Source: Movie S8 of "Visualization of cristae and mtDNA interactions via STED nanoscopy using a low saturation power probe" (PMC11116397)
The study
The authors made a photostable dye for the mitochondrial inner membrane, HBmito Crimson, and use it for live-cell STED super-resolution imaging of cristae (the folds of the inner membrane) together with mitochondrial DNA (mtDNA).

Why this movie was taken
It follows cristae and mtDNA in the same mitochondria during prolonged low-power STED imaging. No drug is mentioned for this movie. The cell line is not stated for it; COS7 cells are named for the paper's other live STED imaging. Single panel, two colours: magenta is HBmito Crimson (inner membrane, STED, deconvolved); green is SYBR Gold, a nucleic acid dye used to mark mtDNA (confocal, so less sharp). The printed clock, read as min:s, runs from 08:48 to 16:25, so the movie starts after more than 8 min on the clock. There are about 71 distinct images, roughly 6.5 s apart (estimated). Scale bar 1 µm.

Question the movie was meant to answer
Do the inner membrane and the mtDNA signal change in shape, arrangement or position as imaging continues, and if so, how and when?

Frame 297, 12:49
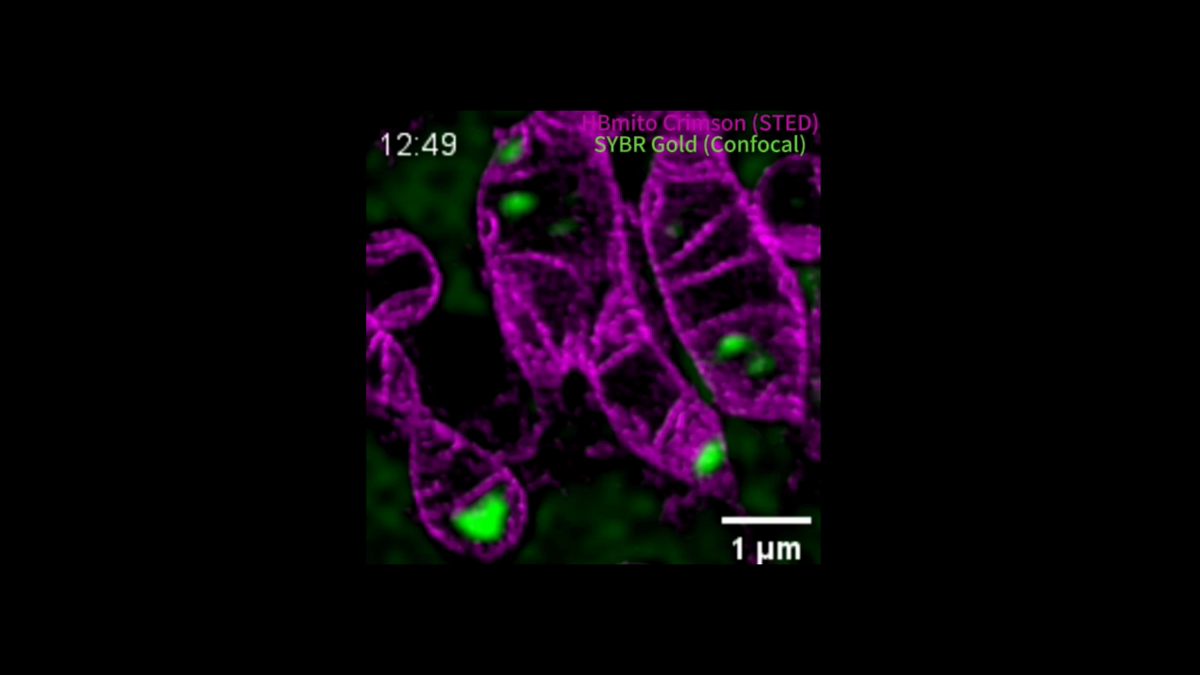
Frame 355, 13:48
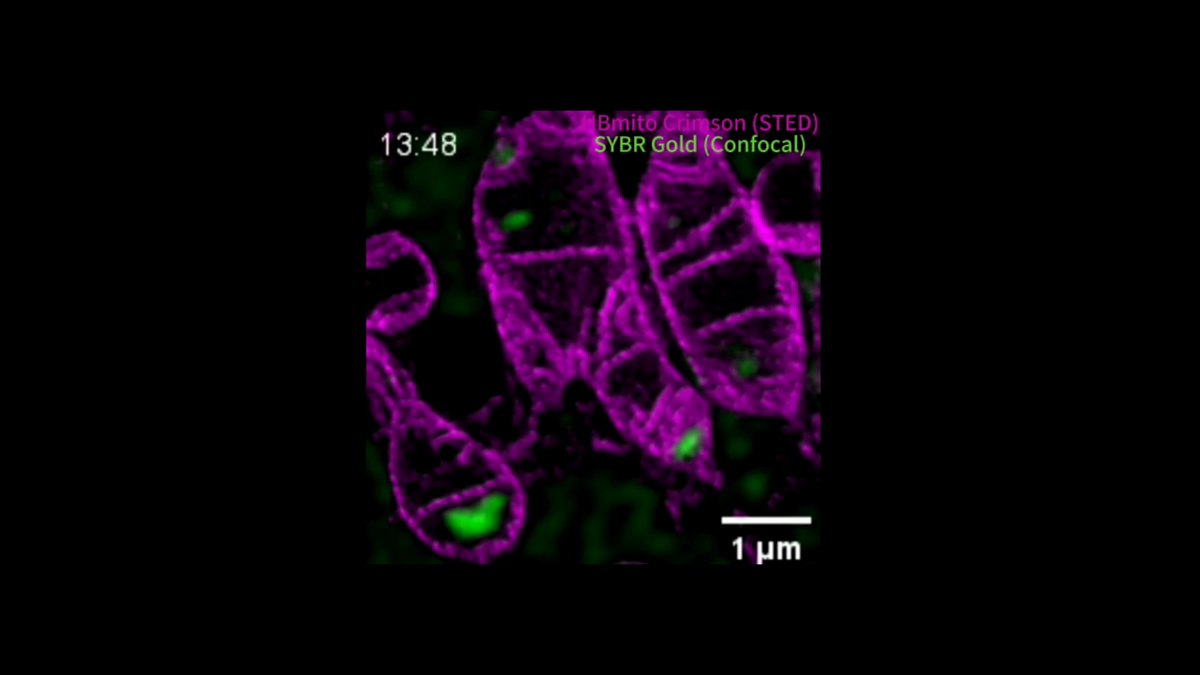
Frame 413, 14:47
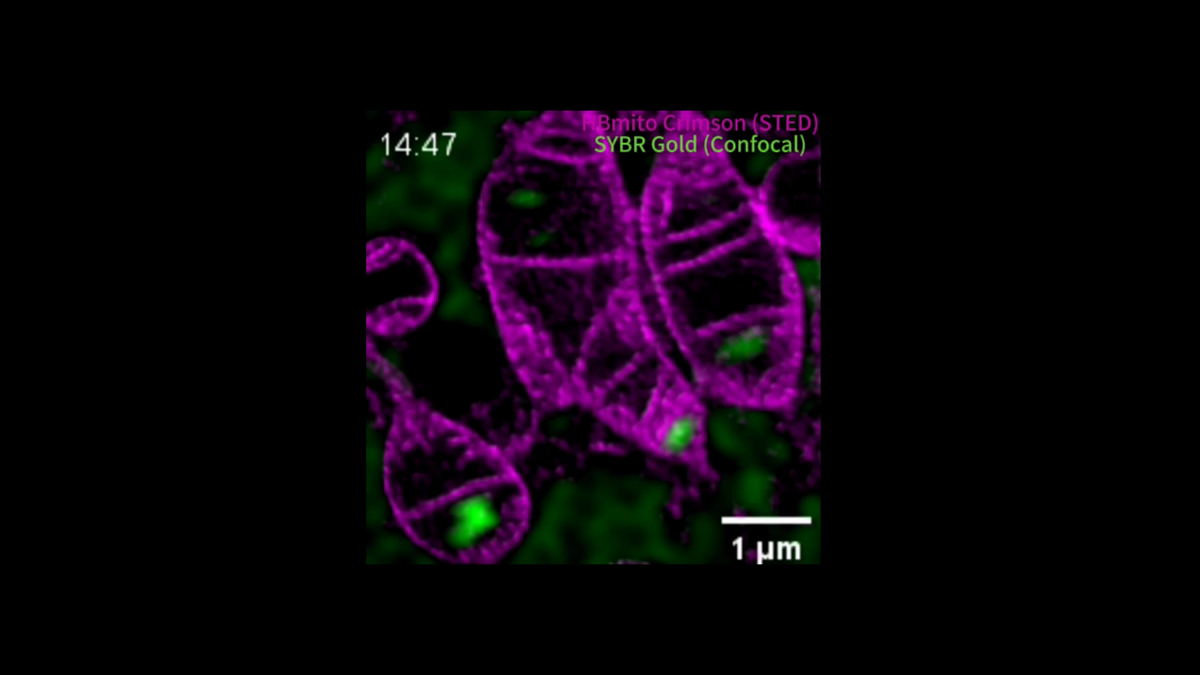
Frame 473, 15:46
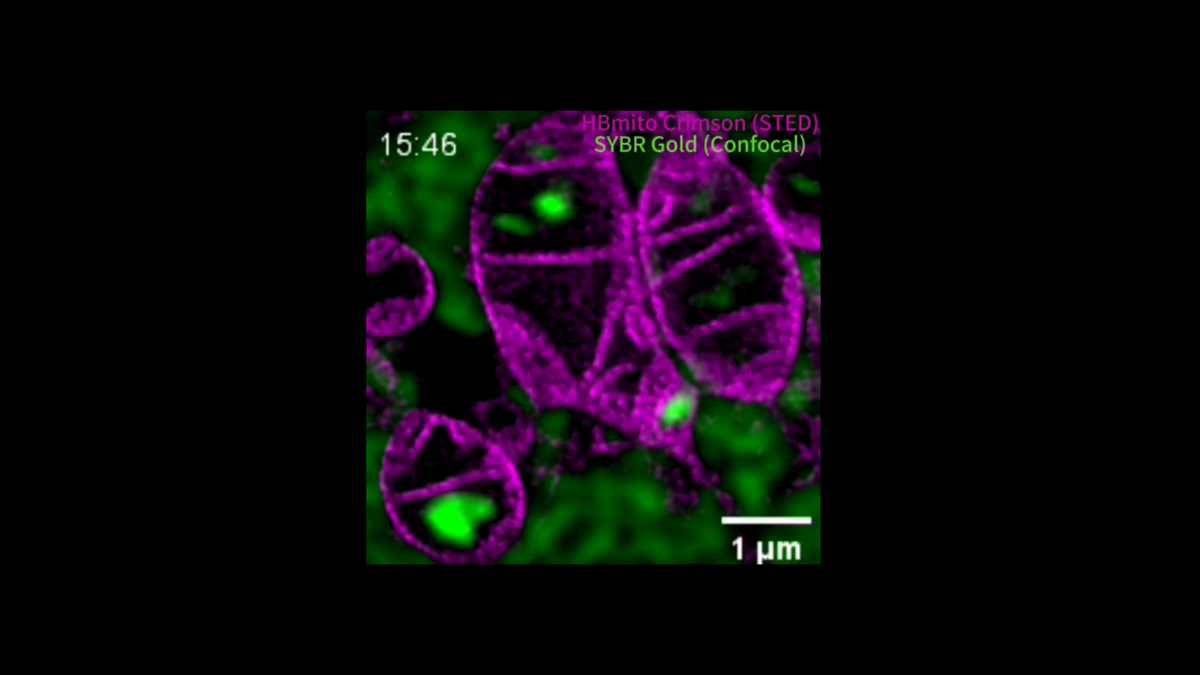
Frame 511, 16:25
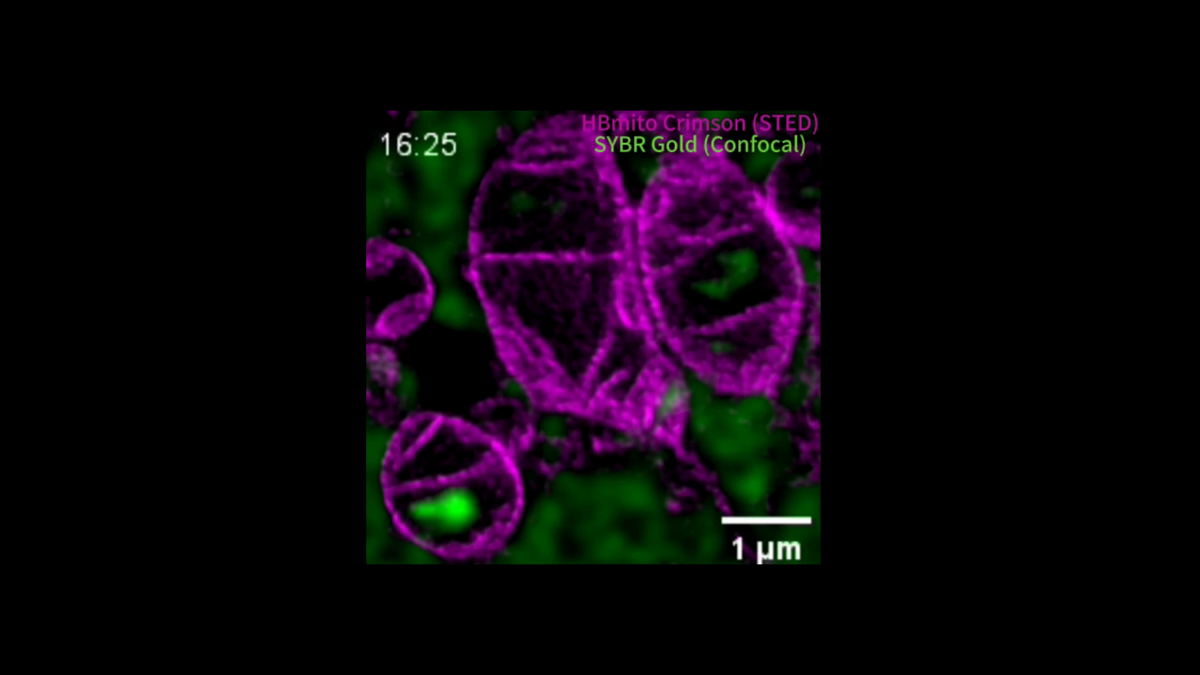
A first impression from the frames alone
MtDNA signal enters a long-empty pocket and extends there. This pocket is open from about 10:32 and shows no clear focus for about 5 min. Signal appears from 15:39 and persists, ending as a curved streak at 16:25. The lower focus weakens over the same interval, and at 15:33 a faint signal may lie near one end of the septum. The paired cristae above also become oblique and then blurred. The inference is passage around a septum edge, perhaps when the septum loosens or tilts. Rise of a nucleoid from another depth is equally compatible with one confocal plane. Direct passage past a full-width crista would be informative about how well septa seal.

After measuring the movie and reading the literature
MtDNA signal enters an empty mitochondrial compartment
In one swollen, stressed mitochondrion, mitochondrial DNA signal appears in a compartment that had been empty for minutes, soon after the membrane wall below it fades at one end; whether the DNA slipped round that wall was not directly seen.

The decisive tests are missing. There is no depth series, no raw data, and no image of DNA signal crossing the wall. The exchange test that could be run went against simple exchange: the two sides do not trade brightness image by image (rho +0.33, n=8).

What is seen is one event in one of three wall-divided mitochondria of Movie S8. This mitochondrion is rounding up and losing cristae, which the authors call early apoptosis. A crista spans it like a wall. Below lies a restless mtDNA cluster; above is a clear pocket. The pocket is essentially dark for 50 images and green in all eight from 15:38, about sixty times the earlier mean. The signal ends as a curved streak. The lower focus is weaker on average but erratic: it returns at 15:51 and 16:17, and had dipped earlier with nothing above. Leaking dye is not the cause, since another empty compartment stays dark.

The wall's left end fades from about 15:12 to 15:45, across the start of the pocket signal, then recovers. The outer wall beside it and the crista above do not fade, so this is local and not a focus change. Against a simple gate, the same end faded for single images twice before without any entry, and the first spot is in mid-pocket.

One mitochondrion in S9 shows that mtDNA can change compartment quickly. A focus held under an arched crista for 33 images leaves in one interval as the arch flattens, and similar signal appears in the lumen. There the niche collapses, so it does not repeat passage past a standing wall.

I favour passage round an edge of the wall at about 55%, by the visible left end at about 35%. A nucleoid rising from another depth is a serious rival (30%). Entry from above is less likely (10%), although the upper signal is gone in the last image. The fading may be local tilt of the membrane. The cause is untested.

The source paper says mtDNA motion widens as cristae are lost, and prints 15:00 and 16:18 with the pocket empty and then filled, unmarked. Fig. S13f reprints the S9 sequence for herniation. Earlier STED work found nucleoids trapped between cristae acting as barriers. What is left as new is one timed, apparent exception with most of the wall still in view. Fast volumetric imaging with a labelled nucleoid protein would decide it.

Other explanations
1) A separate nucleoid rising from another depth in the same pocket: about 30%. For: one confocal plane, rounding organelle, large intensity swings, positive rather than negative lower/pocket correlation, foci also appearing in the upper compartment from about 15:06. Against: no trace in the 12 preceding images; coincidence with the local septum fading and the lower decline.
2) Donor is the compartment above the paired cristae: about 10%. For: its focus is present beforehand, the pair becomes oblique and loses contrast, and at the last image upper signal is 0 while the pocket is bright. Against: upper signal rises on average while the pocket fills (12k to 40k).
3) Dye leak, display gain, bleaching or deconvolution artefact: about 5%. For: cytosolic green rises over the same minutes. Against: the empty compartment in the left mitochondrion stays dark, signal is compact and in 8 of 8 images, other foci are not reduced.
4) Septum-end fading is local tilt of the membrane out of the plane, not an opening. Whole-field defocus is excluded by; local tilt is not. Compatible with 1 and with passage at another depth.

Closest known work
PMC11116397 (source, opened): nearest. Same movie and the general claim that mtDNA moves more widely and is discharged as cristae are lost; it does not identify this entry or its timing to the septum end.
PMC9907107 (passages opened): nearest independent paper. mtDNA 'remained trapped within the larger voids'; lamellar cristae 'generally act as diffusion barriers', in HeLa. Left as new: one timed apparent exception under stress, with most of the wall still in view.
PMC6712041 (passages opened): nucleoids occupy voids between groups of cristae; no crossing in the passages read.
PMC11385563 (passages opened): commentary; cristae 'may act as barriers within the matrix'; nucleoids aggregate without lamellar cristae.
PMC7993880 (passages opened): clustered nucleoids in cristae-poor swollen mitochondria; no crossing in the passages read.
PMC11608329 (passages opened): OPA1 and nucleoid distribution.
PMC6120664 (title/abstract only): mtDNA release from the organelle in apoptosis.
Kondadi 2020 is cited in Fig. S13 for cristae merging and splitting; I did not open it.

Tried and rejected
Image-by-image exchange between lower focus and pocket: not found (rho=+0.33). Dye leak: tested with an empty compartment and rejected. Whole-field defocus as cause of the septum fading: tested with the outer wall and the crista above and rejected. Uniqueness of the fading: it is the longest from 13:08 onward (#59-64) but not the only one; #36 and #55 fade for one image without entry. First tracking run returned no output and was rerun. A straight-line ridge measure suggested a shorter fading, #61-63; path-following gave #59-64. Seven searches found no described single-nucleoid passage past a crista; limited, not proof of absence.

